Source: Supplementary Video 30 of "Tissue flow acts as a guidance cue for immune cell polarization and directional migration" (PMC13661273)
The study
The authors film embryonic myeloid (EM) cells, the first immune cells of the Xenopus laevis embryo, which leave the anterior ventral blood island near the head as single cells. They test what the surrounding tissue does in this migration, in cultured explants and in whole embryos.

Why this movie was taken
It compares two mechanical conditions in living, anaesthetised embryos placed in plasticine moulds at stage 18, with glass on top. Left panel, "Unconstrained embryo": the end of the mould is open, so the embryo can lengthen. Right panel, "Constrained embryo": that end is blocked to restrict lengthening. EM cells carry fluorescent dextran, shown in inverted grey (signal is black); the paper describes labelling by C1-blastomere injection in one place and by grafting labelled tissue in another. Confocal z-stacks (25 µm steps) were taken every 9 min; the printed clock runs from 00:00 to 19:48 (h:min). Scale bars 200 µm.

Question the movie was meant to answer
How do the position, shape and movement of the labelled cells change over time in each of the two conditions, and do the conditions differ?

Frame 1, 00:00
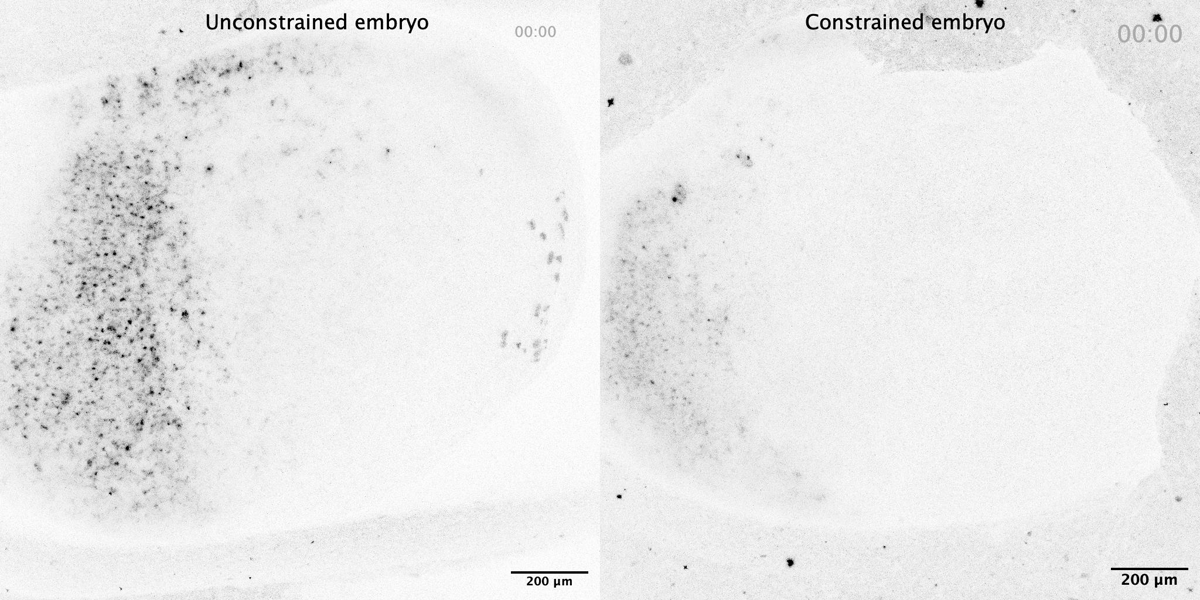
Embryonic myeloid cells arise in the anterior ventral blood island, mesoderm lying beneath the ventral epidermis near the head. From other work, they begin to colonise the embryo at about stages 19-20, as the neurula ends, and spread as single cells well before a functional vasculature exists (PMC13607135). This embryo, mounted at stage 18, therefore starts just before that. Over the same hours the embryo elongates, as dorsal tissues converge and extend and the tail bud grows, so the tissue the cells must cross is itself stretching and changing mechanically. Blocking elongation tests whether the cells need that change, or just their own motility program. Dextran is an inert lineage tracer: it shows where labelled descendants are, but not whether they are myeloid or active.

At the start, dispersal across the flank has hardly begun. In the unconstrained embryo, labelled cells crowd into a dense band at one end, presumably anterior, with only a few faint cells beyond it. More label runs along the dorsal margin, where it is already split into separate blocks nearest the head, so this part is probably somites rather than EM cells. The crowded cells look compact and rounded, without clear protrusions at this magnification. A separate group at the opposite end is too distant to be recent emigrants and is probably another labelled lineage. The constrained embryo also holds its labelled cells at one end, but they are fewer and fainter, so later comparisons should rest on spread from each starting population, not on cell number.

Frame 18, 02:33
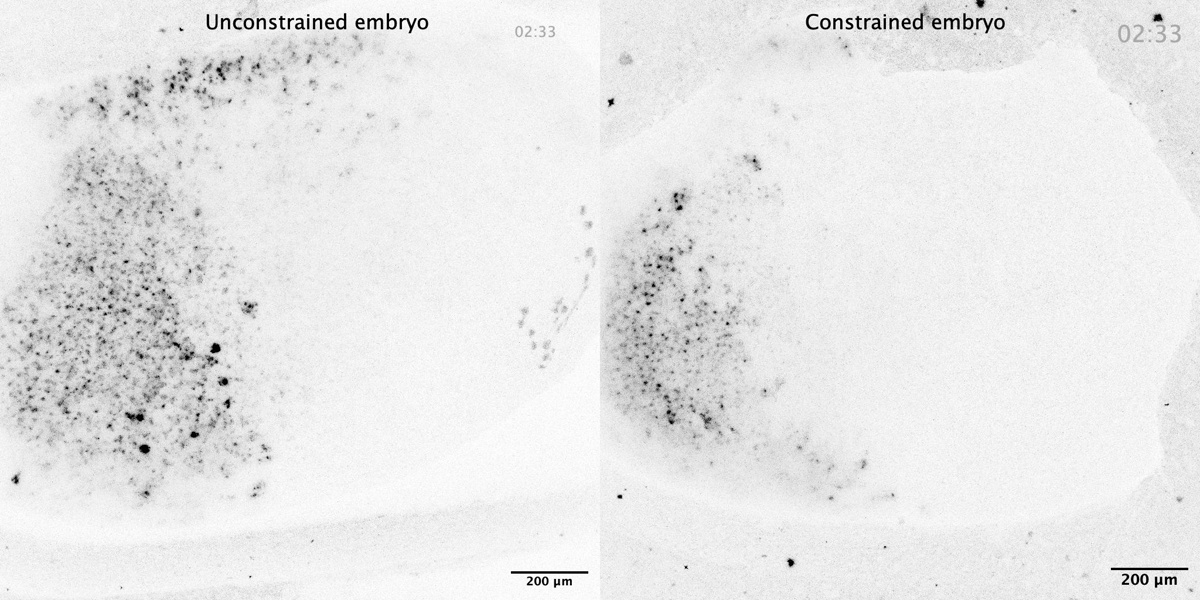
The free embryo's tissue is already moving before its cells scatter: the axis lengthens and the labelled flank sweeps dorsally. Along the dorsal margin, the anterior blocks drift about 30 µm headward while label several hundred micrometres further back moves about 90-150 µm the other way, and the far-end group shifts a further few tens of micrometres outward. Below it, the finer, evenly spaced labelled cells keep a coherent pattern while moving dorsally, by about 50 µm near the head and about 170-220 µm at the edge of the field, with only about 40-70 µm of movement toward the open end. The anterior blocks keep their dorsoventral position, so rolling of the whole embryo is unlikely; late convergence toward the dorsal side would fit. These cells are probably a tissue sheet, and its motion alone can advance the labelled edge, so this is not yet proof of crawling.

From about 00:54, larger, intensely labelled cells or clusters become conspicuous near that edge. Some shift relative to their neighbours, perhaps as cells detach, but extrusion or dying cells would also fit.

The constrained embryo's label becomes clearer and extends along its lower side, but its tissue moves less, mostly under about 60 µm, and its blocked end hardly moves. Early spreading therefore persists despite confinement; the brightening may reflect changing depth.

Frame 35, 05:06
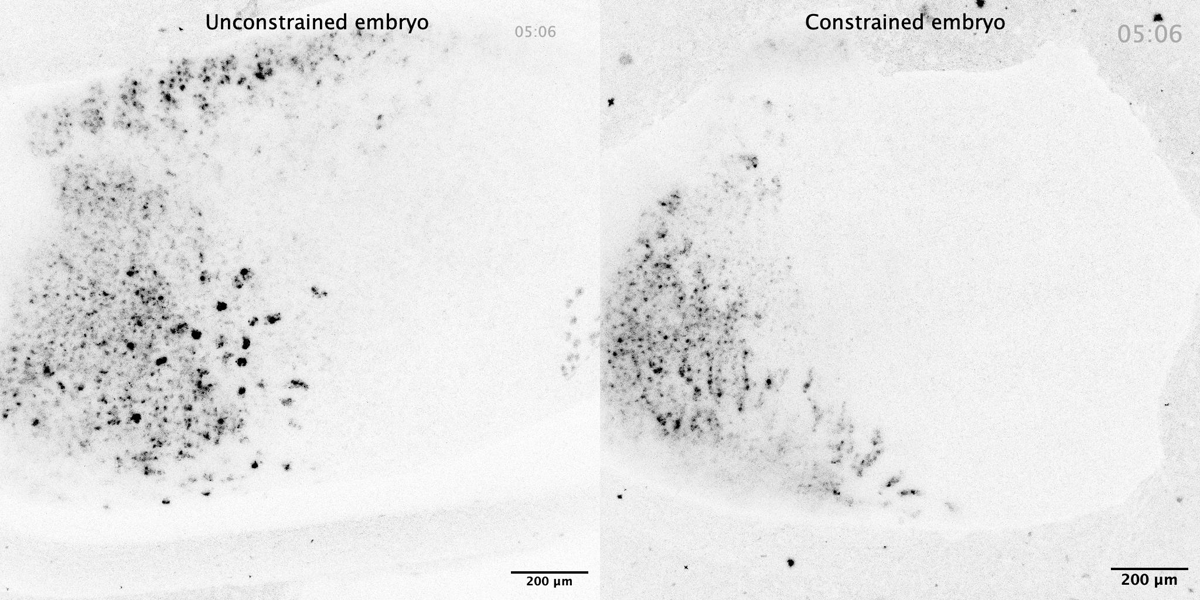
Single-cell dispersal is now under way in the unconstrained embryo. The strongly labelled cells at the edge of the dense field separate, move past it and switch between rounded and irregular shapes. One apparent leader advances about 180 µm toward the open end, fastest between roughly 03:27 and 04:12, while the sheet behind it still moves mainly dorsally and only about 0-45 µm in that direction. Such unequal movement favours crawling over passive carriage by the tissue, and the cells' persistence makes death or extrusion less likely. The far-end group also moves off toward the edge of the field, so elongation continues alongside migration. The anterior somite-like blocks stop drifting headward at about 03:54 and start to follow toward the open end, so from here the body itself begins to carry the label and any crawling must be judged against that drift.

In the constrained embryo, the blocked end stays put, but labelled cells along the lower margin form elongated, parallel streaks from about 03:27 and climb dorsally. One faint streak that can be followed from 02:51 moves about 115 µm dorsally, while the fine label of the surrounding tissue moves only about 15-20 µm. Differential movement favours migrating cells over another segmented tissue. Progress toward the blocked end is modest, and the flank beyond the streaks is still empty.

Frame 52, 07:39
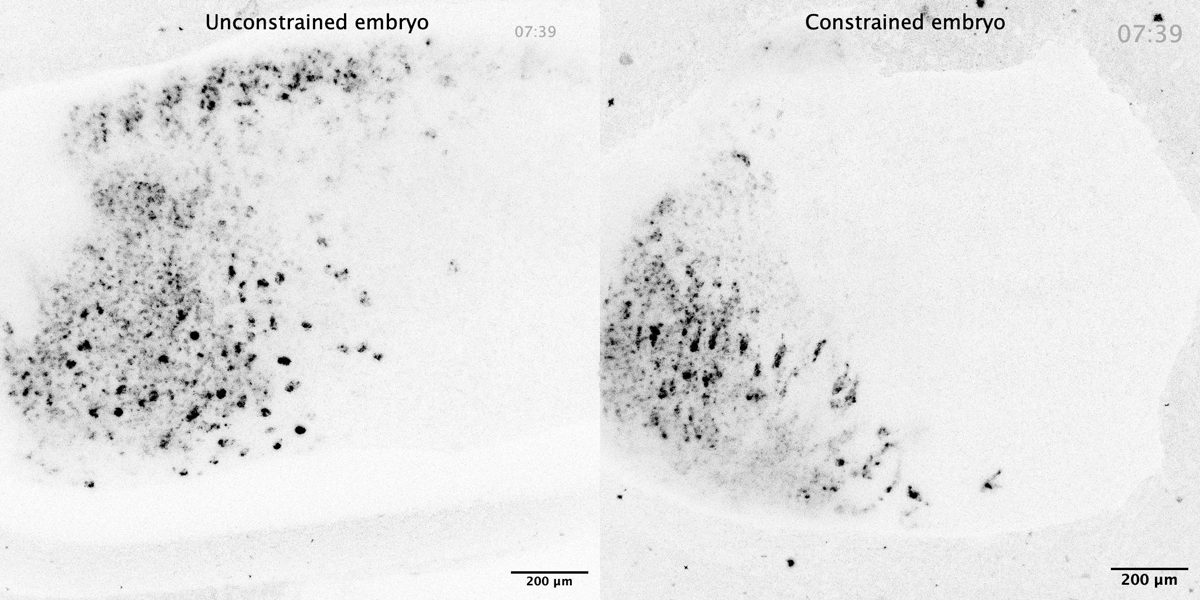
Labelled cells are migrating in both embryos, but in different directions: toward the open end and individually in the free embryo, mainly dorsally in the confined one. Without confinement, the whole body slides and stretches toward the open end, by about 40-105 µm in the dense field and 110-150 µm along the somite-like band, and the far-end group leaves view. The leader covers about 350 µm at a fairly steady pace. The band at its level along the axis moves about 150-170 µm, so roughly 200 µm remains, which strongly supports crawling. Smaller, irregular cells follow it separately; the largest, rounded ones lag and move largely with the tissue, perhaps being less polarised or of another type.

In the constrained embryo, where the tissue hardly shifts, one cell breaks away at the lower front, elongates and branches, advancing about 100 µm toward the blocked end. Confined cells can therefore still protrude and move. Behind it, the parallel streaks are separate elongated cells, which become bolder and climb about 80-90 µm dorsally as a loose front, several times further than the fine label around them. They lie along their direction of travel, so they look like polarised migrating cells rather than segmented tissue; what lines them up cannot be seen here.

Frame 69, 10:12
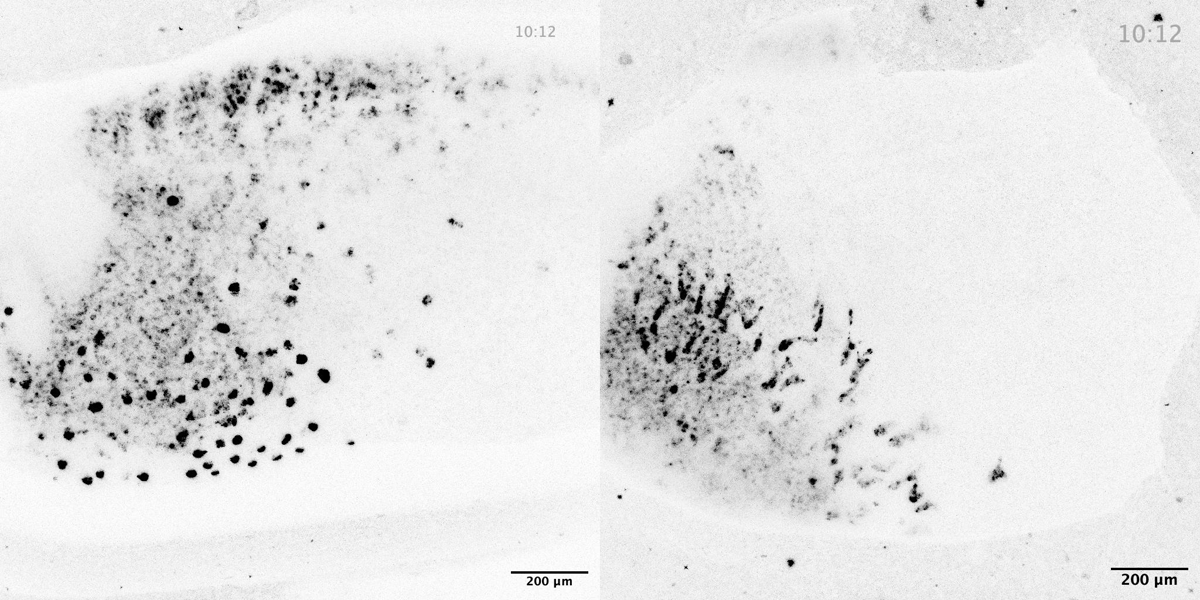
Both populations are still crawling, the free cells across the flank and the confined streak cells dorsally, but the confined pioneer has stopped advancing. Three of the foremost irregular cells in the unconstrained embryo advance about 130-230 µm, against roughly 60-85 µm of drift in the somite-like blocks, so more than half of their progress is probably crawling. Smaller cells also scatter into the upper flank.

A second population rounds up and brightens, lining the ventral edge of the field. The largest of these cells hardly moves after about 08:06, and another settles in the dorsal patch by 09:00. They may be arrested myeloid cells, cells loaded with engulfed label, or a different lineage; brightness alone cannot say. The fine mosaic left between them looks more like a continuous sheet.

In the constrained embryo, the lone pioneer stretches, bends and then rebranches, but ends only about 25 µm from where it began. Its protrusive machinery therefore works without producing sustained travel. The elongated streak cells behind it keep climbing dorsally, by about 60-100 µm against only about 20 µm in the tissue around them. Confined cells thus retain sustained motility; it simply does not carry them toward the blocked end.

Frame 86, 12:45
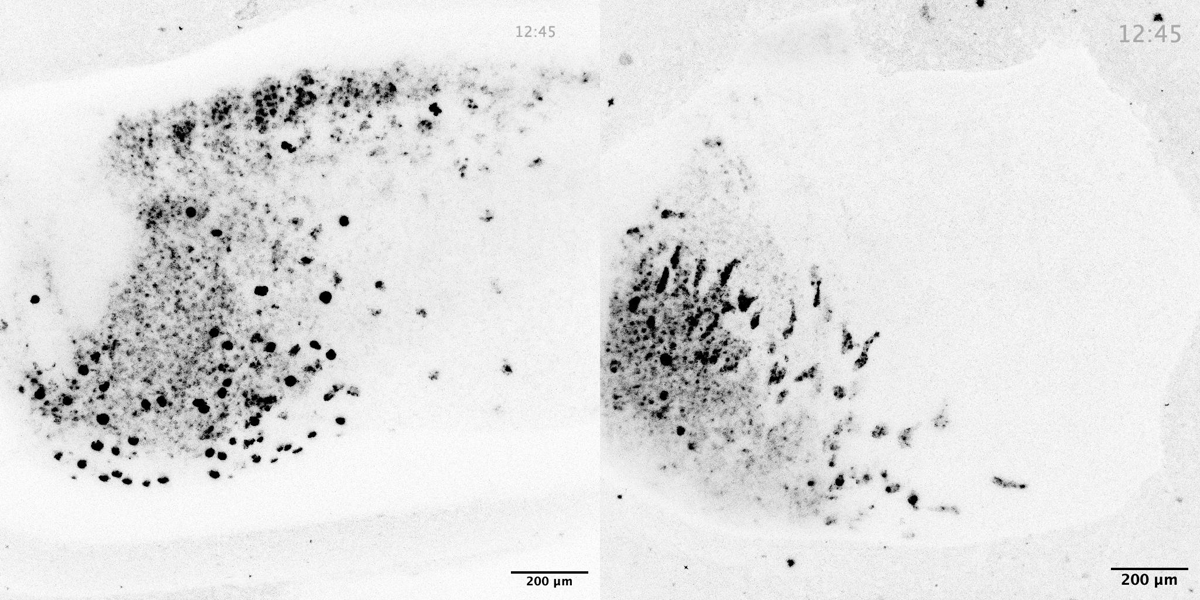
Dispersal and rounding look like interchangeable states in the free embryo. A pair of irregular cells or lobes condenses into a single dark, rounded body by 11:06, and another cell rounds near the somite-like blocks by 11:51, then becomes two-lobed by 12:45. This weakens the earlier idea of permanent arrest: mitotic rounding could explain the brief episode, while long-lasting rounding may reflect poor adhesion or lost polarity. The persistently rounded cells move only about 50-80 µm, matching tissue drift. The irregular front still advances, its furthest ventral member lying roughly 200 µm beyond the earlier ventral front; crossing neighbours make individual tracks uncertain. Other irregular cells scatter below the somite-like blocks.

The confined cells are not immobile. The elongated streak cells climb another 30-75 µm dorsally, against about 20-25 µm in the tissue around them, so they are still crawling, though more slowly. The ventral cells loosen into more separate, branched cells, so separation is delayed rather than abolished. The pioneer stays compact, then stretches along the body axis from about 11:51, yet gains only around 30 µm. Polarisation is therefore possible under confinement and dorsal travel continues, while travel along the blocked axis stays small; substrate resistance or weak guidance in that direction could explain this.

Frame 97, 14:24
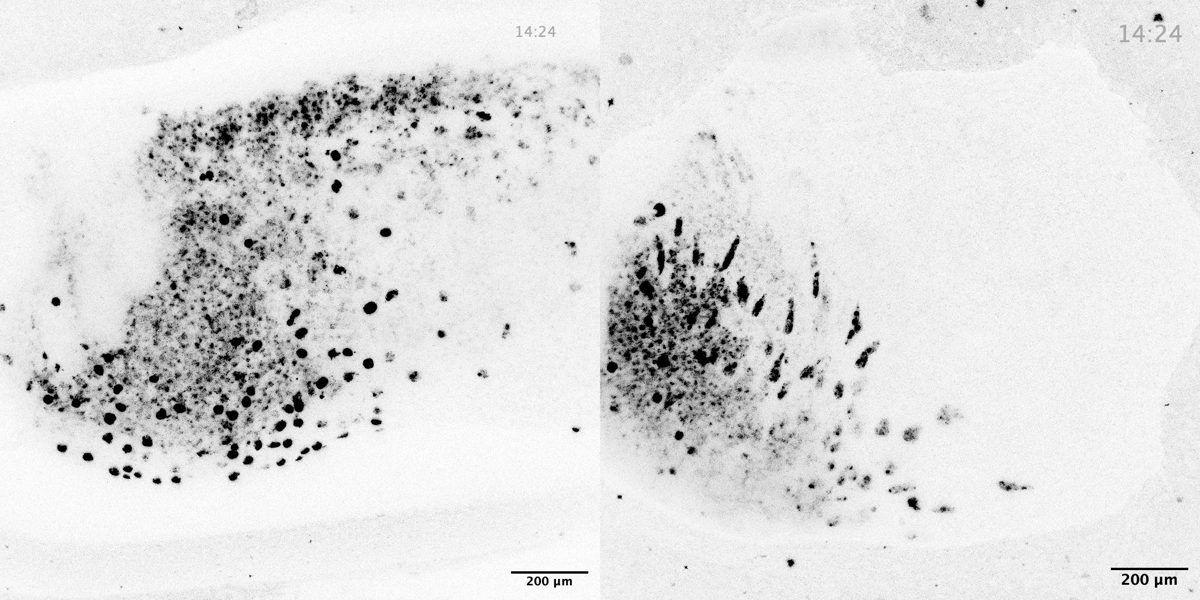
Tissue movement now accounts for most of the apparent spread in the free embryo, with crawling and shape change layered on top. Rounded cells near the front and the somite-like band shift about 90-120 µm toward the open end, whereas label near the head moves only about 20-50 µm. The dorsal band moves almost as one piece, about 105-110 µm along most of its length, so the stretching lies between the head and the flank. One step, at 14:15-14:24, moves everything at once by about 15-25 µm, probably the embryo slipping in its mould. Single irregular cells still scatter ahead, but changing neighbours make their individual gains uncertain.

Rounded cells also remain dynamic. A two-lobed one elongates, another briefly stretches by 14:06 and rounds again, and a new round cell appears below the somite-like blocks by 13:48. It lies about 80 µm from its neighbour, so arrival from deeper tissue or rapid rounding fits better than a fresh division.

Confined cells now mostly hold their places relative to their tissue. The pioneer gains only about 10-15 µm, and the loosened ventral cells barely advance, so separation alone does not produce dispersal. Dorsal cells stay elongated and roughly parallel, shifting about 15-50 µm dorsally, but the tissue around them moves about 20-25 µm the same way, so active dorsal crawling has weakened.

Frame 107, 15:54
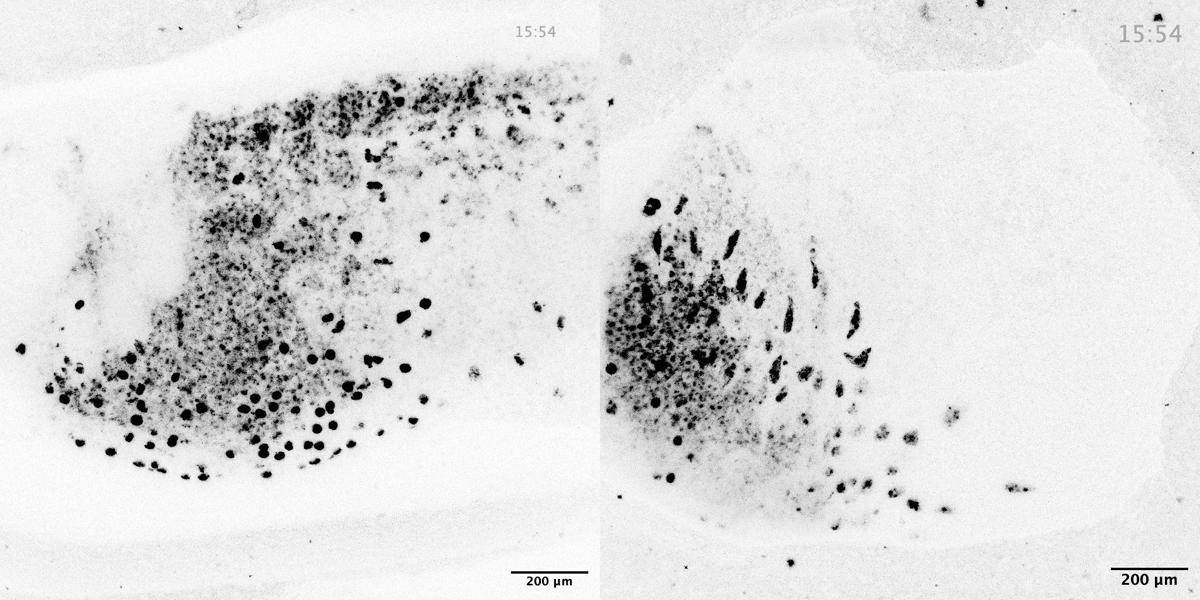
Axis extension is still carrying the free embryo's labelled cells. Rounded cells on the flank and the anterior edge of the somite-like band both move about 90-100 µm toward the open end, whereas label near the head moves only about 50-60 µm. The pace is uneven: between 15:00 and 15:27 the head moves about 27 µm and the band about 45 µm together, so part of the transport is a lurch of the whole body, with stretch on top. The gradient still fits a stretching tissue, and the similar flank shifts leave little net crawling by these rounded cells. Farther out, irregular cells keep changing their arrangement, but their tracks remain ambiguous.

Cells below the somite-like band continue to alternate between states: one rounds by 14:42, elongates by 15:09 and is compact again at the end, while another becomes compact and intensely labelled by 15:27 where only fainter, irregular cells had been. Such rapid shape changes favour living cells cycling their adhesion and cortical tension, although depth changes could contribute.

The confined pioneer gains only about 10 µm. The parallel streak cells creep about 20-45 µm dorsally, and the most dorsal one about 60 µm, against about 15 µm in the tissue around them, so confinement still permits slow dorsal crawling without spread along the axis.

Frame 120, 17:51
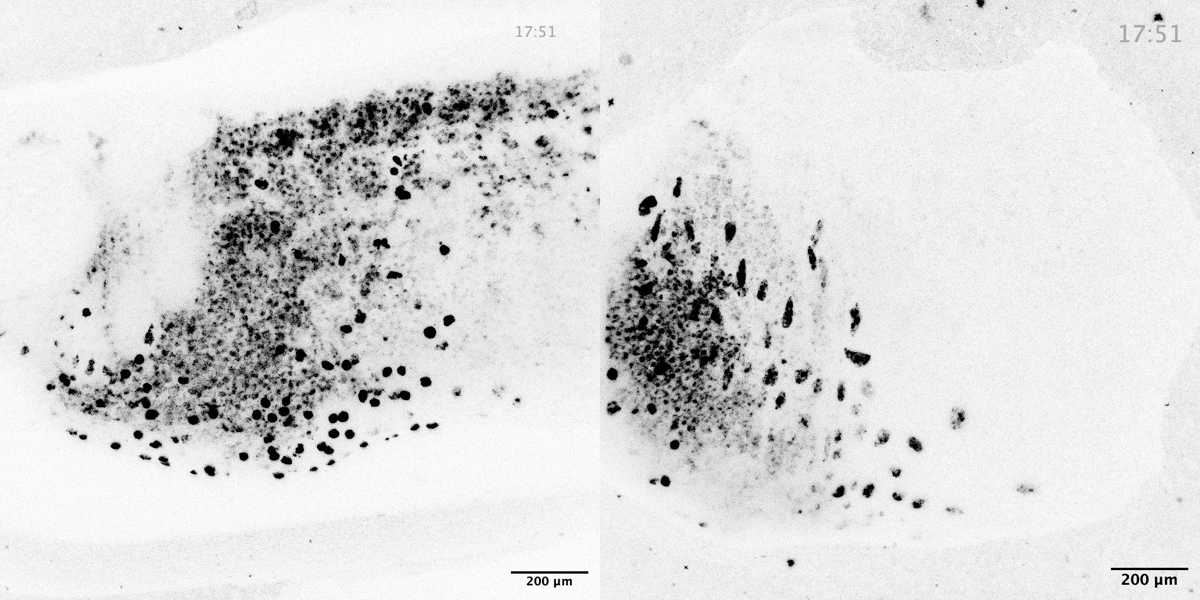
Tissue extension still carries the free embryo's labelled cells, but at only about half its recent hourly pace. Flank cells and the anterior edge of the somite-like band shift 60-75 µm in nearly two hours, while a cell near the head moves about 25 µm. The gradient persists, so elongation is probably slowing, and rounded flank cells again gain little by crawling. Several of the farthest irregular cells pass out of view toward the open end, so the visible front now understates the spread.

Below the somite-like band, an irregular cell forms an arched, lobed chain by 16:48 and is two separate compact bodies by 16:57, which stay close together until 17:51. Division, two overlapping cells parting, or fragmentation would all fit. A nearby rounded cell becomes two-lobed at 17:06, is round again by 17:24 and irregular once more from 17:42, supporting reversible rounding.

The confined front is almost stationary. Its pioneer gains about 20 µm and fades, perhaps moving deeper or losing label. Behind it, one streak cell slides about 50 µm dorsally, about twice the shift of the tissue around it, and another reorients across its neighbours, along the body axis, so these cells remain motile but do not spread toward the blocked end.

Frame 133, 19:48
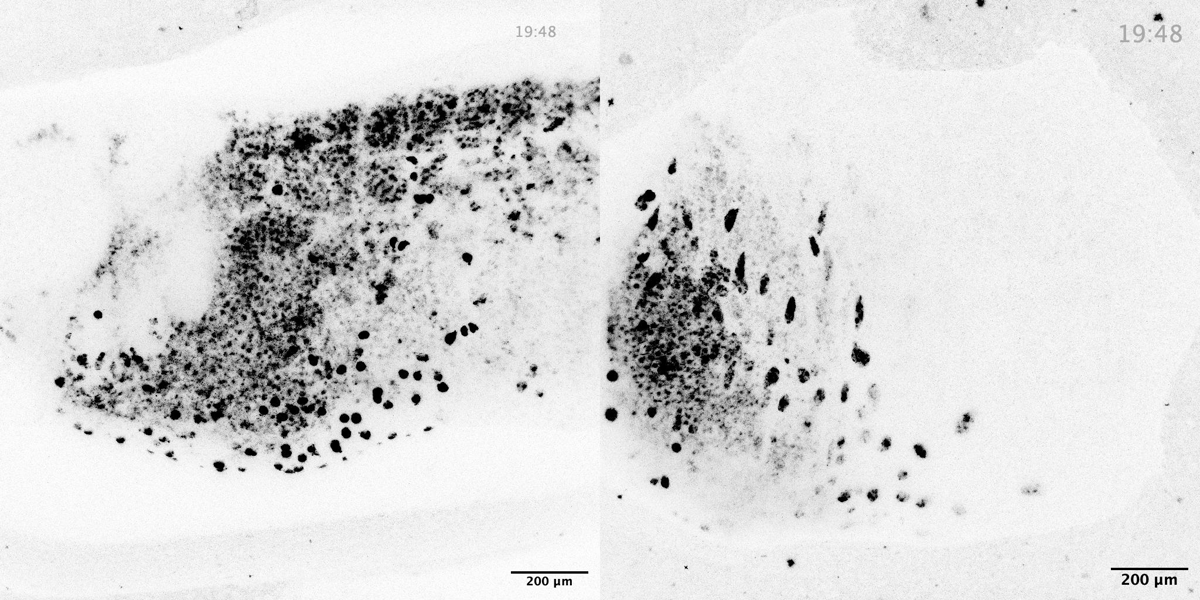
Elongation keeps slowing and still carries most of the free embryo's labelled cells. Rounded flank cells shift about 45-60 µm toward the open end, a head cell about 30 µm, and the farthest visible irregular cells gain little beyond that drift. One rounded flank cell becomes lobed by 18:09 and two smaller, similar bodies by 18:27, which stay side by side; division fits best, so at least some rounding is probably mitotic. Below the somite-like band, an irregular cell or small cluster lengthens into a dense streak by 18:54, then shortens, so local motility persists.

The confined front remains stalled: the faint pioneer moves about 15 µm and the nearest branched cell about 25 µm. A transverse streak cell becomes compact, while the most dorsal cell slides about 60 µm dorsally; other streak cells move about 15-35 µm dorsally, little more than the 20 µm or so of their tissue.

Confinement thus leaves protrusion and dorsal migration possible but limits head-to-tail spread. Lost tissue transport explains part of this; altered mechanics or guidance may explain why so little crawling is directed along the axis, though one embryo per condition cannot separate them.

